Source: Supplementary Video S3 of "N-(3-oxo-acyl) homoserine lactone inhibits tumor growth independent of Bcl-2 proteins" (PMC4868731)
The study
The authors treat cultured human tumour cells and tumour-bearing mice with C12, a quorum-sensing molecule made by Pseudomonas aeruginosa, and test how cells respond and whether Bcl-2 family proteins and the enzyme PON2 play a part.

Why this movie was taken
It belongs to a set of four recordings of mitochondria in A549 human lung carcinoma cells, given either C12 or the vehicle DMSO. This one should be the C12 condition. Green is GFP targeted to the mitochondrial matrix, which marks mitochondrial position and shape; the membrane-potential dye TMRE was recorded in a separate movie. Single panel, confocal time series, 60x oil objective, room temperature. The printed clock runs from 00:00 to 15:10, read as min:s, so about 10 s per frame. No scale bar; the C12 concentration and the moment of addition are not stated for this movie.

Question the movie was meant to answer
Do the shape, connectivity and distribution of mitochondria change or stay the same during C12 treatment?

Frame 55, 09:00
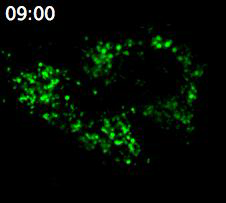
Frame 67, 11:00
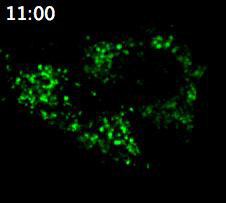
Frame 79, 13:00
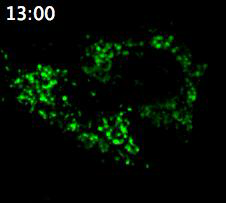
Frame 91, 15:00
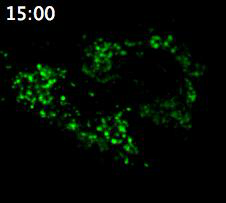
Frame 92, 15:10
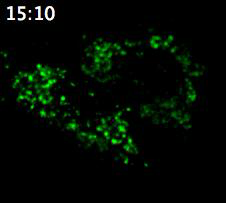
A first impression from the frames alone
A group of solid bright bodies opens into a lasting ring with a dark centre. At 00:00 this site holds compact, filled round bodies. It loosens around 09:50-11:00, encloses a small dark centre by about 12:00 and is a clear ring at 15:00-15:10, after most TMRE has gone (notes). Uncoupled mitochondria in other cells can curl into cups that look like rings. Here several separate bodies could instead be pushed apart by an unlabelled vesicle or vacuole growing between them. The slow opening and persistence make this more than a chance line-up.

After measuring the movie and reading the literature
Clump opens into a C, not a ring
At one place in one C12-treated lung tumour cell, a clump of rounded mitochondrial bodies opens into a dark-centred C between about 6 and 9 minutes, but it is not a closed ring, it barely widens later, and similar gaps are about as common in the vehicle-treated cell.

Two results speak against a special event and come first. Gaps like this one are as common in the vehicle cell: 16.8 per 1000 bright pixels in DMSO and 12.6 in C12 late in the movies. And across the C12 cell, gaps do not open preferentially when local membrane potential is lost: 14 of 77 do so within 8 frames, against 17.6 expected by chance. What remains is one site in one cell.

At that site the change is real. Late in the film three bright bodies surround a dark centre, frame after frame. It is a C rather than a ring: its east side is almost as dark as its middle, and no threshold encloses a hole. The starting clump was not one solid mass, since three peaks can be separated in the first frame, although that display is saturated.

The opening is also earlier than the first reader thought. The vertical spread of the clump is flat at about 2.5 pixels until 06:00, climbs to about 3.3 by 09:00 and then changes little. The middle falls from 0.67 to 0.40 of the bodies' brightness over 06:50-09:10. The dye TMRE falls at the same place at about 07:00-08:00, and the paper's example trace has C12 arriving at 5 minutes. So the opening overlaps depolarisation rather than following it. With one event, and no cell-wide link, cause is untested. My earlier estimate from fitted bodies placed the movement before depolarisation; those fits were saturated, and I have withdrawn it.

After 09:10, the contrast between bodies and centre stays near 120-130 levels while brightness fades. The slow clearing seen by eye at 10-15 minutes is mostly that fading. Saturation alone could not have hidden the gap, and the centre loses far more signal than the bodies, so display does not explain everything.

A vesicle growing between the bodies could give the early widening, but nothing marks a vesicle, one side is open, and widening almost stops. A single cup-shaped mitochondrion is known after the uncoupler CCCP (PMC5762872), yet three separate starting peaks fit it poorly. A small rearrangement or rounding of clumped mitochondria is the simplest reading, with focus change not excluded.

The paper reports no change in average shape and shows depolarisation; it does not mention this site. Nothing here contradicts it. Vehicle and C12 are one GFP cell each, and without z-stacks or a second marker the content of the gap is unknown.

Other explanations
1. Focus change or projection of separate mitochondria, about 17%. For: one optical plane; gaps equally common in DMSO. Against: the C keeps its geometry for over 20 frames, though DMSO gaps can last as long.
2. One cup-shaped mitochondrion after uncoupling, about 10%. For: the opening overlaps local TMRE loss, and CCCP gives ring-like mitochondria within 10 min. Against: three peaks from the start, open side, no cell-wide timing link.
3. An unlabelled vesicle or vacuole pushing bodies apart, about 5%. For: the clump does widen, SD 2.5 to 3.3 px, while the centre darkens at f37-54, which a growing vesicle would also give. Against: it hardly widens afterwards and the east side is as dark as the centre; no vesicle marker.
4. Display artefact only, about 3%. For: early saturation; late change resembles subtraction of a constant. Against: gain test and centre loss.

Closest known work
Nearest: PMC5762872 (passages opened). CCCP turns single tubular mitochondria into spheroids that look like rings within 10 min, mostly without a through hole. Same: a dark-centred matrix-GFP figure within minutes of depolarisation. Different: here several bodies, an open C, and C12. Left as new: only one unexplained local example, with no shown cause.
PMC4247758 (opened): ring or cup mitochondrial spheroids after CCCP with lysosomal markers; not testable here.
PMC7261938 (passages opened): the same molecule fragments mitochondria in fibroblasts at 1-3 h; the passages read describe no minutes-scale ring.
PMC6695387 (passages opened): 100 uM for 6 h reduces mitochondrial area and length/width in bronchial epithelial cells.
PMC4332965 (abstract opening only): spheroids against autophagosomes.

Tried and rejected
My earlier reading that the bodies separated mainly at 03:20-06:20, partly before the drug, rested on saturated fits; the fit-free spread puts it at about 06:00-09:00, so it is withdrawn. A general link between gaps opening and TMRE loss was tested and not found (14 of 77). In the same run, persistent gap onsets in C12 were highest in f33-45 bin (5.1 per 1000 px) and in DMSO in f59-71 bin (6.7), giving no clear C12 excess overall. My statement that GFP dims in every region from the start is narrowed: at the site it first rises from 49.9 to 65.2 and then falls to about 48, partly because bodies drift through a fixed box. Backward hole tracking before f43 jumped to a neighbouring gap. One detector gave no output; another was not shown to find the target; the one used does, but accepts any surrounded gap. No physical size is given because there is no scale bar.

